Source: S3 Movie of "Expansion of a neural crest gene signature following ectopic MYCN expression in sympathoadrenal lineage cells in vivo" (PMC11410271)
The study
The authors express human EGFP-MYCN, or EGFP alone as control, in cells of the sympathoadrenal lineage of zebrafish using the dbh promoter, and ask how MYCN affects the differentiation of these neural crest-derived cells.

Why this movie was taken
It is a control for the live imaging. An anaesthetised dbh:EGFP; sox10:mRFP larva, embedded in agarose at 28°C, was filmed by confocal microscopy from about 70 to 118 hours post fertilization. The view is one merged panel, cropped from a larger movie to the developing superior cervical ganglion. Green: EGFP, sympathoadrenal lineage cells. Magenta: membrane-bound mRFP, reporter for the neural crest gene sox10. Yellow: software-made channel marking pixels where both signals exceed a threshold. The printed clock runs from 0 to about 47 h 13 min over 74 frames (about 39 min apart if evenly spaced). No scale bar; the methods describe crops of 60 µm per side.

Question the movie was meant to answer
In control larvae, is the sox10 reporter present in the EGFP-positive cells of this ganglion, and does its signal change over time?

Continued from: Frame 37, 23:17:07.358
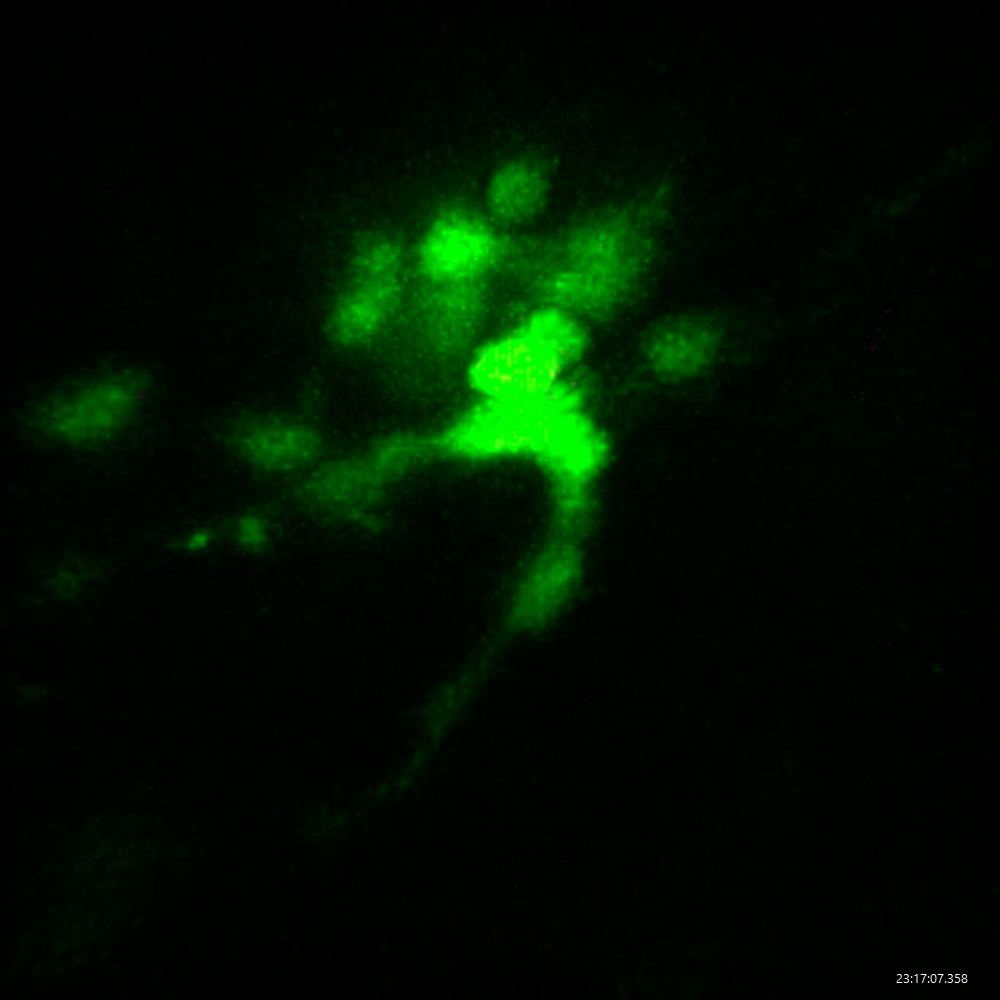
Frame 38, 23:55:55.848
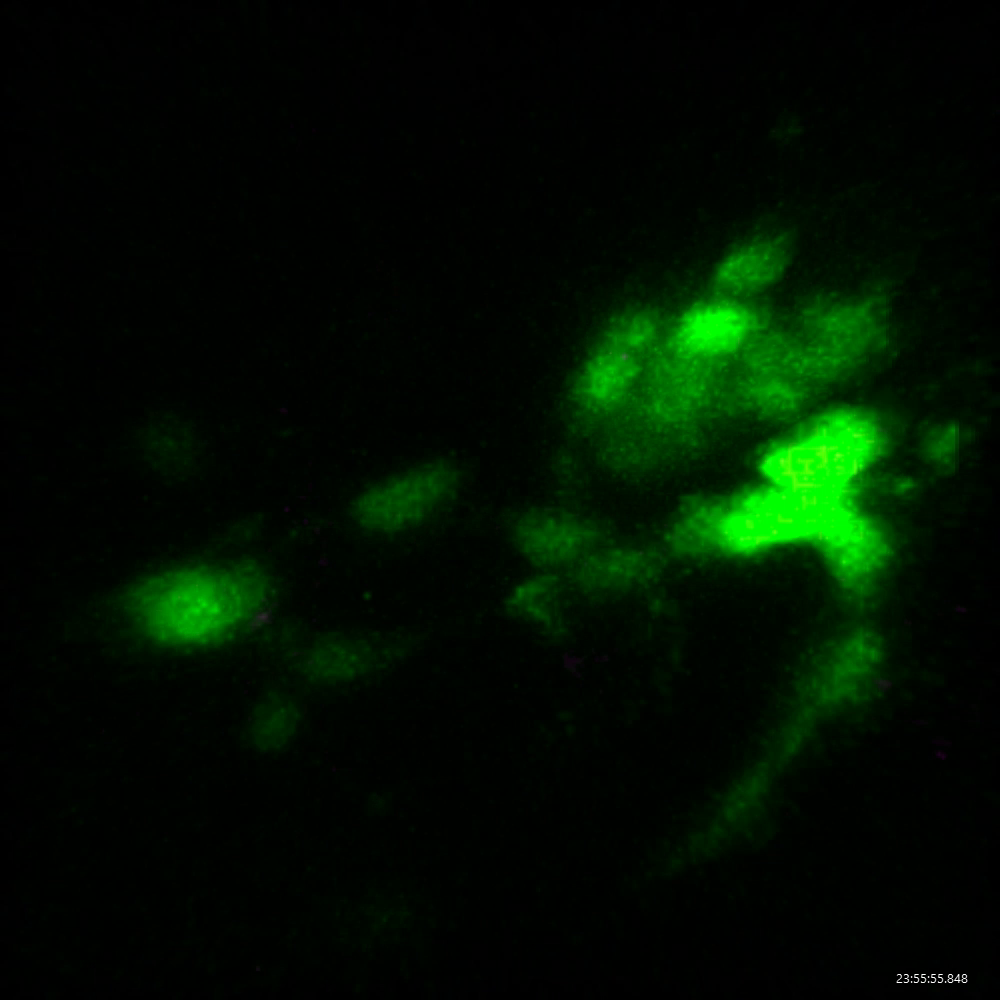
The sympathoadrenal cells keep their arrangement, and the ganglion itself barely moves: the view is re-centred by about 30 µm, while the larva shifts only 2–3 µm. The upper somata nevertheless lag the two central cells by a few micrometres, widening that gap through loosening or tilt. The new framing takes in a well-labelled oval EGFP cell and fainter bodies beyond the row's dim end, where the lineage evidently continues as a loose chain.

The lower cell's long neurite keeps its swelling at about the same distance from the soma, again against a migrating cell. Its fine end looks broader and a few micrometres shorter, and its base is dimmer, so depth is as likely as partial retraction.

Software overlap is about as extensive as before, mainly in the upper cell with a few pixels in the lower one, and the mRFP beneath it is very weak. The reporter therefore remains just above detection in one or two strongly EGFP-positive cells, and this step neither deepens nor reverses the decline.

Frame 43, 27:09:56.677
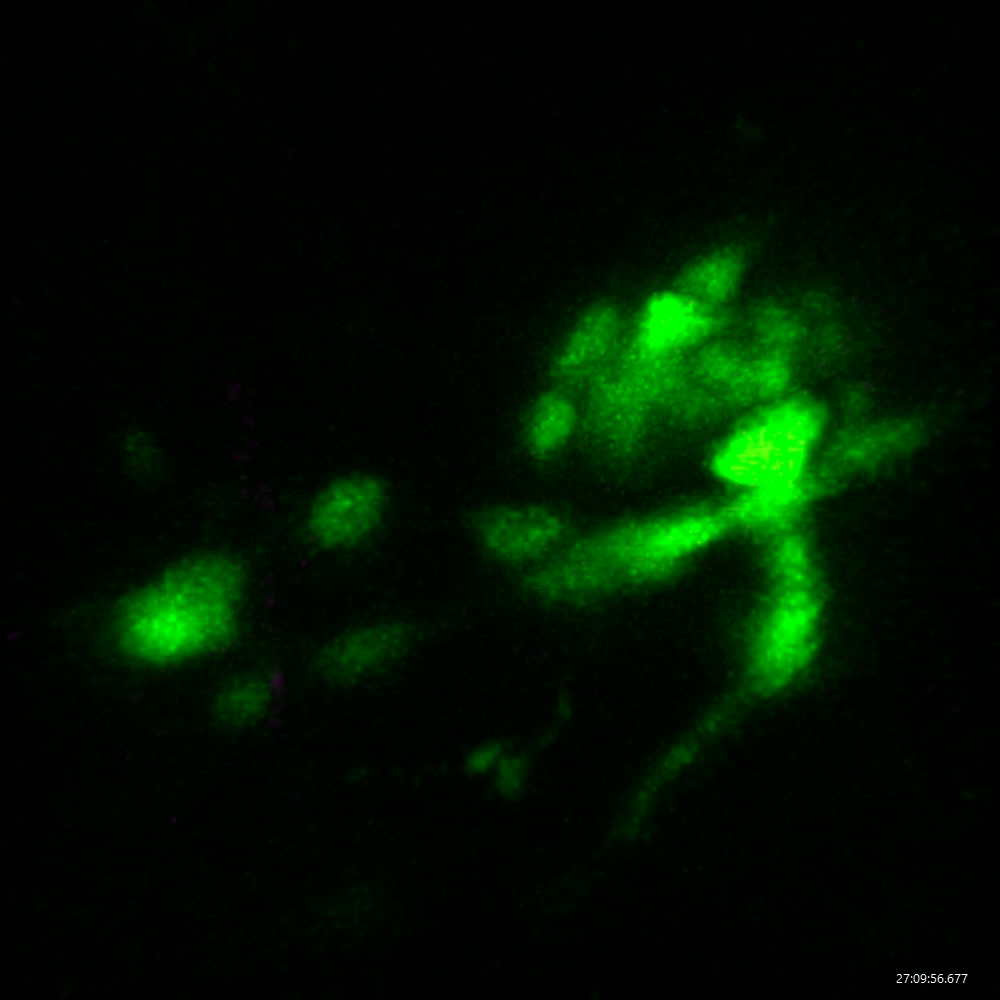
The lower sympathoadrenal cell redistributes its EGFP-filled cytoplasm into its processes. Its centre is still a compact body at 25:52, then shrinks to a narrow node by 27:10 as the neurite's swelling brightens to nearly soma size. Allowing for drift, the swelling barely moves, so cytoplasm, or even the nucleus, may be passing into it. I was too firm in ruling out a migrating cell body, though a tilted section could look similar. The neurite's fine end fades by 25:13 and returns with similar reach, so the earlier shortening was probably focus.

Toward the row's dim end, a short arm becomes a spindle of roughly 15–20 µm, perhaps a separate cell. Below it, a fine beaded neurite appears and forks into two bulbs, possibly exploratory tips. Two already distinct upper somata move gradually apart without visible division.

Software overlap persists in the upper central cell alone, still low and fluctuating, while a faint sox10-positive line reappears beyond the row.

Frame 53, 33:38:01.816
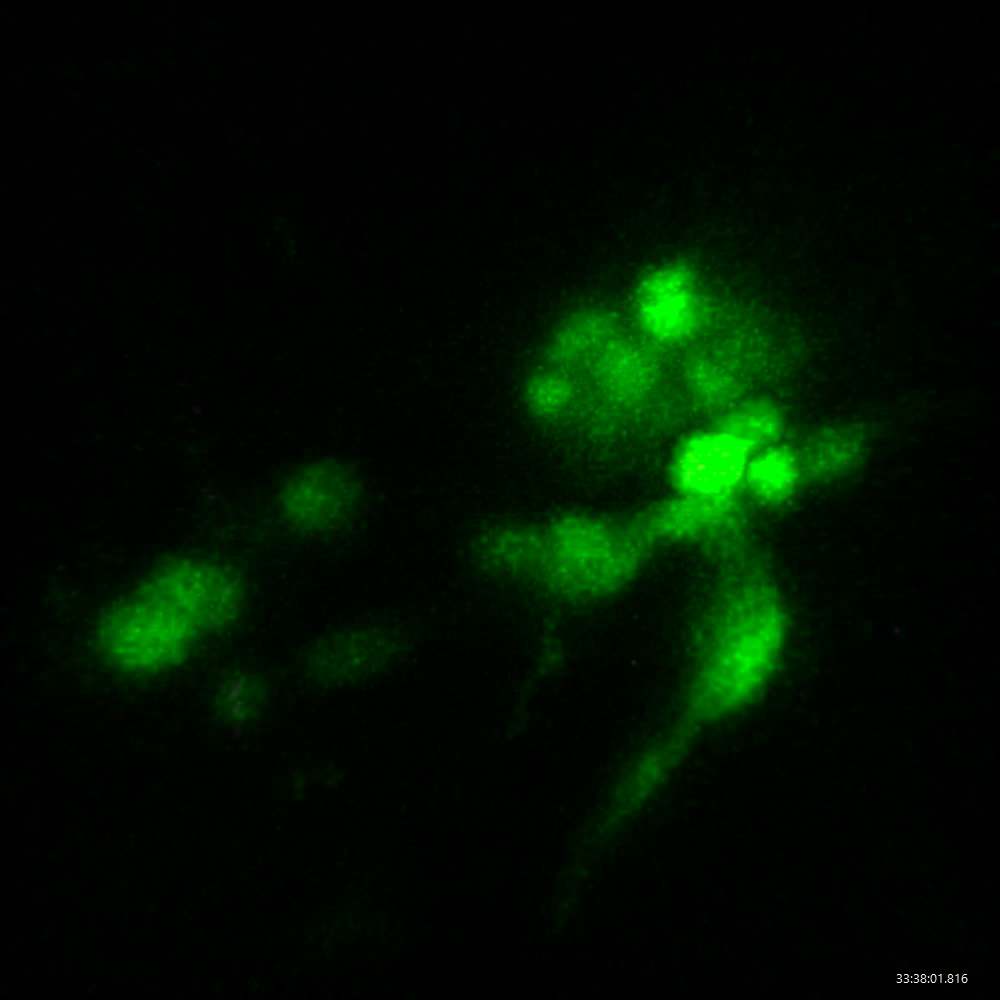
The upper central sympathoadrenal cell resolves into smaller, rounder bodies. It is one plump cell until about 29:06, becomes lobed with a side arm by 30:24, then shows a bright body about 5 µm wide, separated from the larger remainder by a dark seam by 32:20; a dimmer lobe lies above. This could be an unequal-looking division, fragmentation of a dying cell, or a neighbour emerging from overlap. With no nuclear marker, none is proven, though the earlier notch fits overlapping cells.

The lower cell's swelling persists as a soma-sized, tapered body of about 10 by 6 µm, with only a dim stalk back to the row. It is probably a real neuronal soma, so my growth cone or varicosity reading was likely wrong. Its leading neurite gains several micrometres beyond drift. The row's spindle gathers into a rounder soma, and the fine beaded neurite appears to hang from it.

Software overlap drops by two-thirds between 29:06 and 29:45 and then dwindles to a few pixels, although EGFP in that cell dims only slightly. The wider companion view keeps strong mRFP in the nerve over the ganglion, so the red channel as a whole has not bleached. True loss of low reporter is possible, but so is slipping below the threshold in deeper cells.

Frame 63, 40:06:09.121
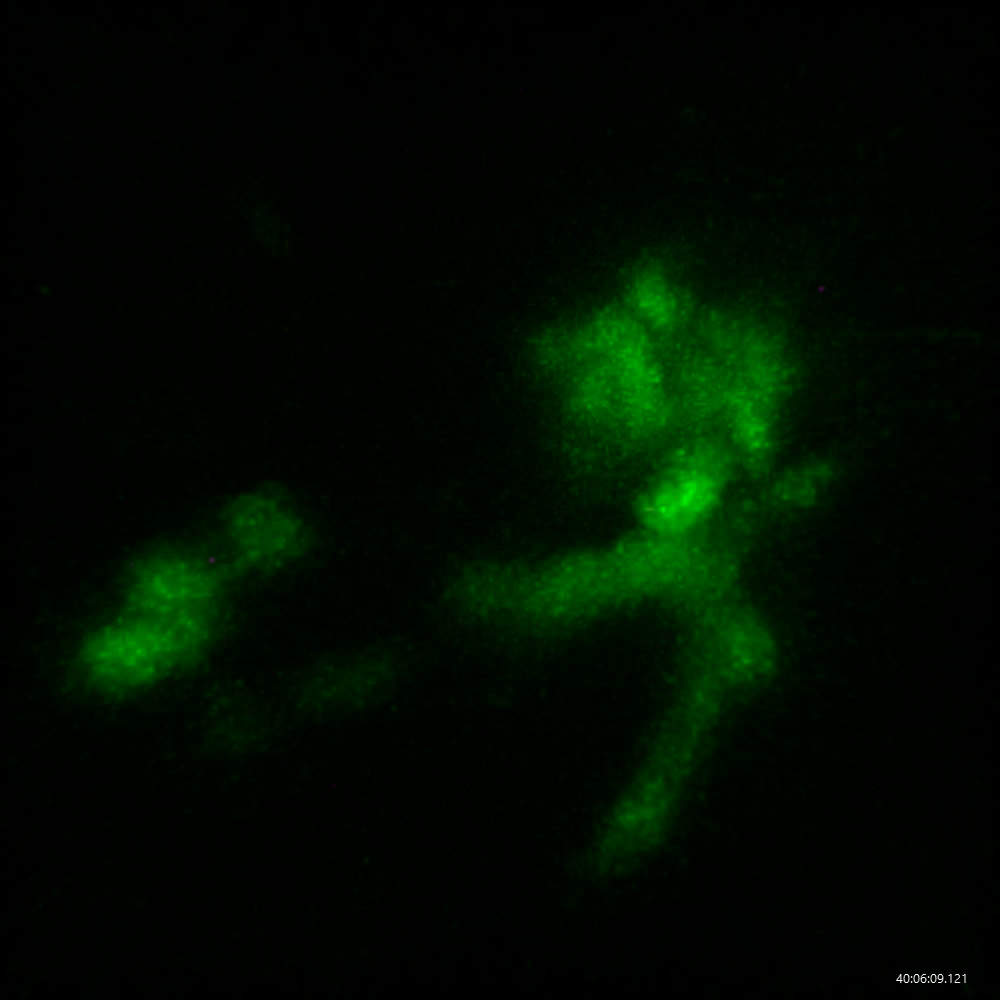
The lower sympathoadrenal cell shifts EGFP-filled cytoplasm farther along its leading process. Its soma-sized swelling gathers into a round body by 36:52, while the neurite beyond thickens into a spindle by 38:09. By 40:06 the body is dim and angular, and the neurite is a stout rod with a club-like end, several micrometres short of its former reach. Cytoplasm flowing outward while the fine tip withdraws would fit; so would soma advance or changed focus. Beading before degeneration seems less likely, since body and rod look joined again.

Farther along the chain, the round cell closes a gap of a few micrometres toward its oval neighbour, which lengthens, suggesting packing. The row's soma flattens into a band and its beaded neurite is lost from view. The upper central cell's small side body fades without enlarging, which lends no support to division.

EGFP dims across the ganglion, so bleaching or depth is likelier than dbh shutdown. Software overlap disappears too, but with both signals weak, low sox10 reporter remains the safest reading.

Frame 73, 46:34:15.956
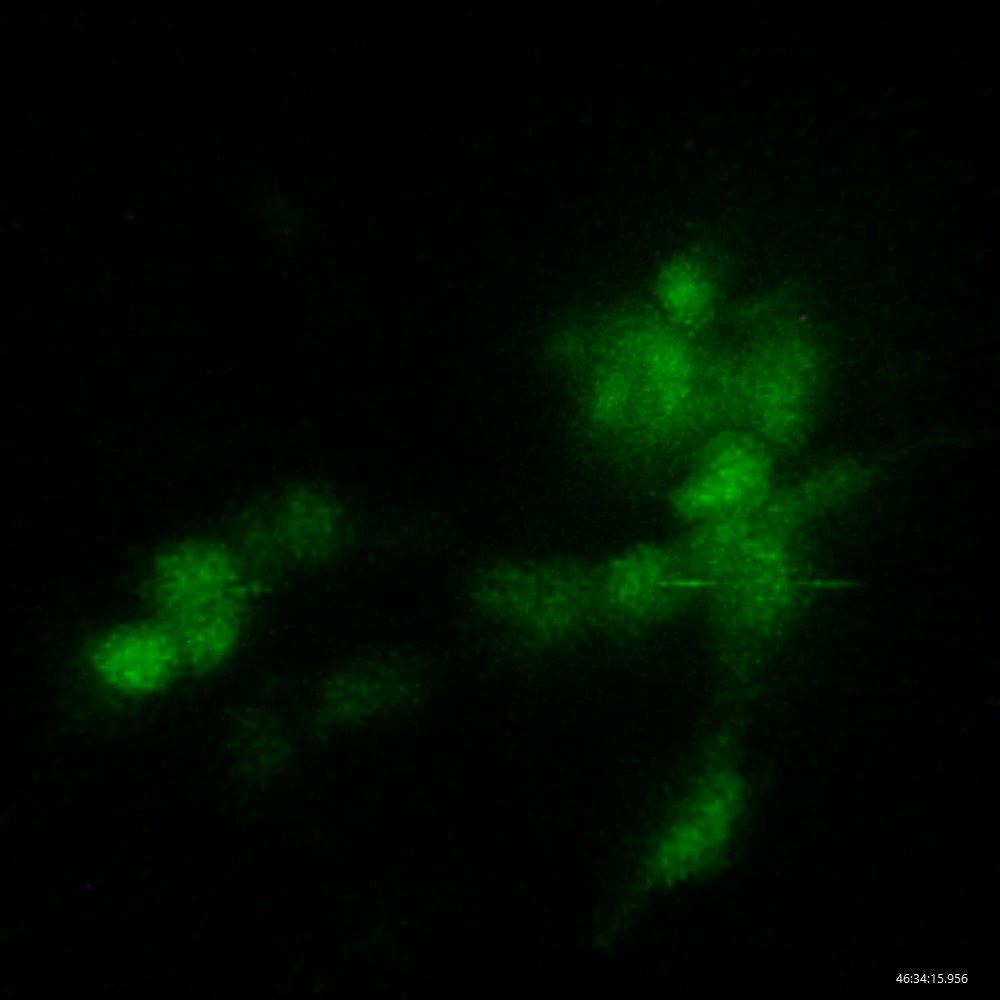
The lower sympathoadrenal process again concentrates EGFP-filled cytoplasm at its far end. The angular body near the row merges into the broad junction by 41:24, while the distal rod becomes a soma-sized spindle, rounds up around 43:20 and draws out again. Only a dim stalk joins it to the row. It moves little beyond drift, so a soma may already have advanced along the process, or a separate cell lies there. Its fine tip is back by 41:24 and then holds its reach, so the withdrawal I suggested at 40:06 was probably a focus effect.

The row's band now looks split into two bodies, and the chain's long oval shows a rounder cell beside a narrower neighbour. Packed cells resolving is likelier than division, which isn't seen. A dim fibre on the other side of the junction varies without clear growth.

No software overlap appears, although EGFP remains. In the wider companion view the nerve over the ganglion still carries mRFP, though about a third dimmer than at 29:00, so some general dimming adds to the loss and its specificity to these cells remains unproven.

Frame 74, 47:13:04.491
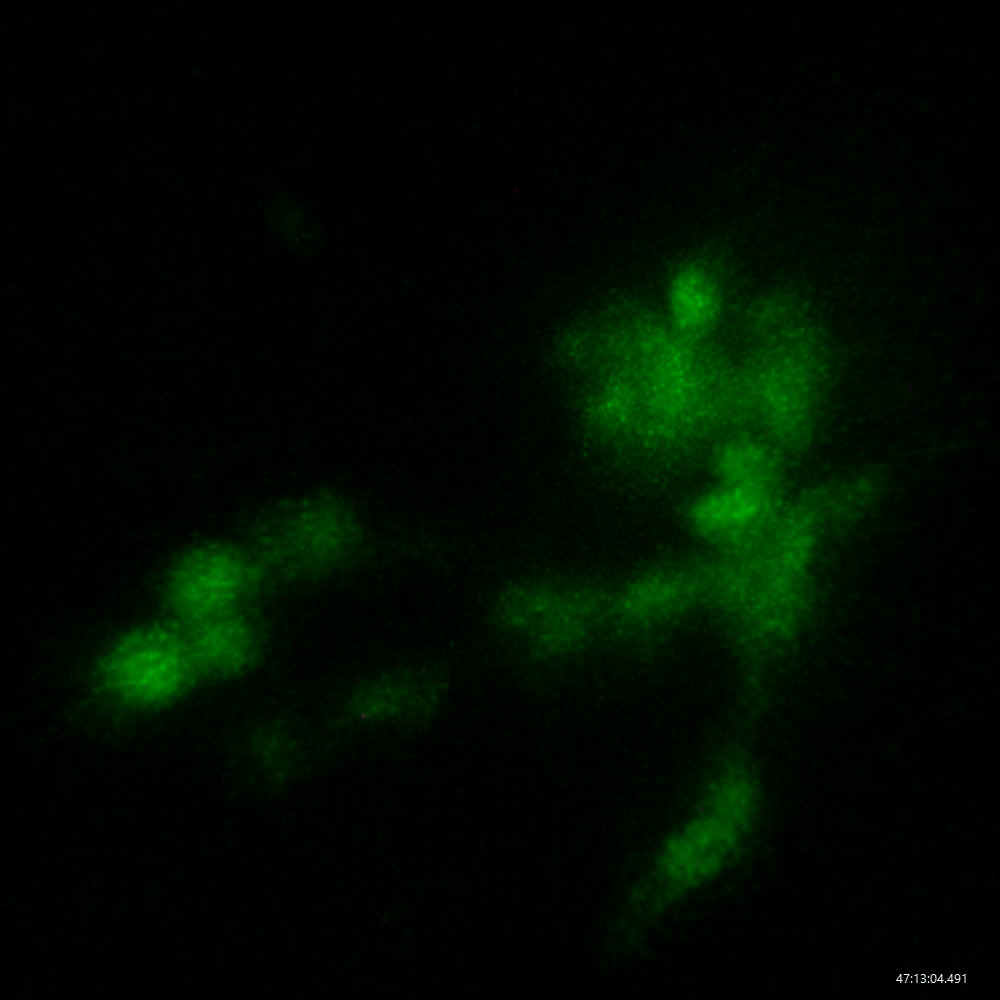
The sympathoadrenal cells end the movie as a connected ganglion that still deforms slightly, with most cells moving together by only about 1 µm. The bright oval cell above the lower junction changes most: it becomes two lobes joined by a narrow waist. Division is possible within 39 minutes, but overlapping neighbours or a tilted section is likelier, and no later frame shows whether two cells separate. In the chain, the long oval now looks like two rounded bodies beside their brighter neighbour, which strengthens the packed-cell reading.

The soma-sized spindle on the lower process stays at the end of its dim stalk and keeps its fine tip, so there is no clear outgrowth or withdrawal.

EGFP persists, so the dbh reporter remains detectable, but software overlap is still absent. In this control, sox10 reporter was clearest in a few cells at the start, became confined to one bright cell and is undetectable at the end. That fits normal Sox10 shutdown during neuronal differentiation. The nerve over the ganglion still shows mRFP, so the reporter is not bleached away everywhere, but both signals have dimmed and a threshold effect remains possible.

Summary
The superior cervical ganglion forms from neural crest cells that, in other work, downregulate Sox10 as they become noradrenergic neurons. Here dbh-driven EGFP marks cells already in that programme, while sox10:mRFP reports current or recent crest or glial identity. At 0:00 (about 70 hpf) the EGFP-positive cells are a loose group, some already bearing processes, crossed by probable glial strands along nerves. From about 3:50 the strand-side cell moves several micrometres toward the centre, beyond the larva's own shift. The strongest neuron shrinks at 8:24 and is gone by 9:03. By 12:17–16:49 the cells pack into an upper cluster above two parallel spindles. From 16:49 a branched process extends below the row, becoming one process over 40 µm long by 22:38. A swelling on it reaches soma size by 27:10, and from 41:24 a soma-sized spindle lies farther out, joined by a dim stalk. Other EGFP cells form a chain that looks closely packed by 47:13. No division is proven. Large early shifts are the larva moving; sudden jumps such as that at 23:55 are re-centring of the view. Set against the companion movie's scale bar, the crop is about 105 µm wide.

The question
The movie answers this partly. Some EGFP-positive cells probably contain sox10 reporter: at 0:00 overlap marks roughly two-fifths of the round soma and a quarter of the strand-side cell, but little of the strongest neuron. It falls to under a tenth by 3:14, recovers to about a fifth in both by 10:59, and is widespread at 14:53, when EGFP is brightest though mRFP is weak. From about 16:49 it is mainly in the upper central cell, drops sharply between 29:06 and 29:45, and is gone by 36:52 while EGFP remains. Equally EGFP-bright neighbours lack it, so simple bleed-through is unlikely, though apposed glial membrane could contribute. mRFP itself in the EGFP cells falls early and keeps falling, so overlap, which also depends on EGFP, is a poor measure of its level. This fits a low reporter declining during differentiation. In the uncropped companion movie, the nerve over the ganglion stays mRFP-positive to the end, undimmed when overlap drops at 29:45. That argues against general bleaching; depth, later dimming of both signals and the threshold still limit the conclusion.

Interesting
1. The lower process carries a swelling that becomes soma-sized (27:10–47:13). A neuron may be moving its cell body along its leading process, or a separate cell may lie there. I have low to moderate confidence in soma movement. A nuclear reporter with sparse membrane labelling, imaged in full z-stacks, would decide.

2. Intense sox10:mRFP touches the strand-side cell at 11:38, lies about 50 µm along the row at 12:17, is central at 12:56 and back on the far side at 13:35. Motile glia or progenitors may be surveying the ganglion, perhaps clearing debris from the lost neuron. I am fairly sure the signal is mobile, but not whether it is one cell or what it does. Faster imaging with glial and cell-death markers, or glial ablation, would test this.

3. Overlap stays in the upper central cell from about 16:49 to 29:06 but is scarce in its neighbours. Cells may lose the sox10 reporter at different times, or this one may touch glial membrane. I have low confidence in the timing difference. Single-cell sox10 and dbh in situ hybridisation, or a destabilised sox10 reporter with sparse labelling, could separate these.

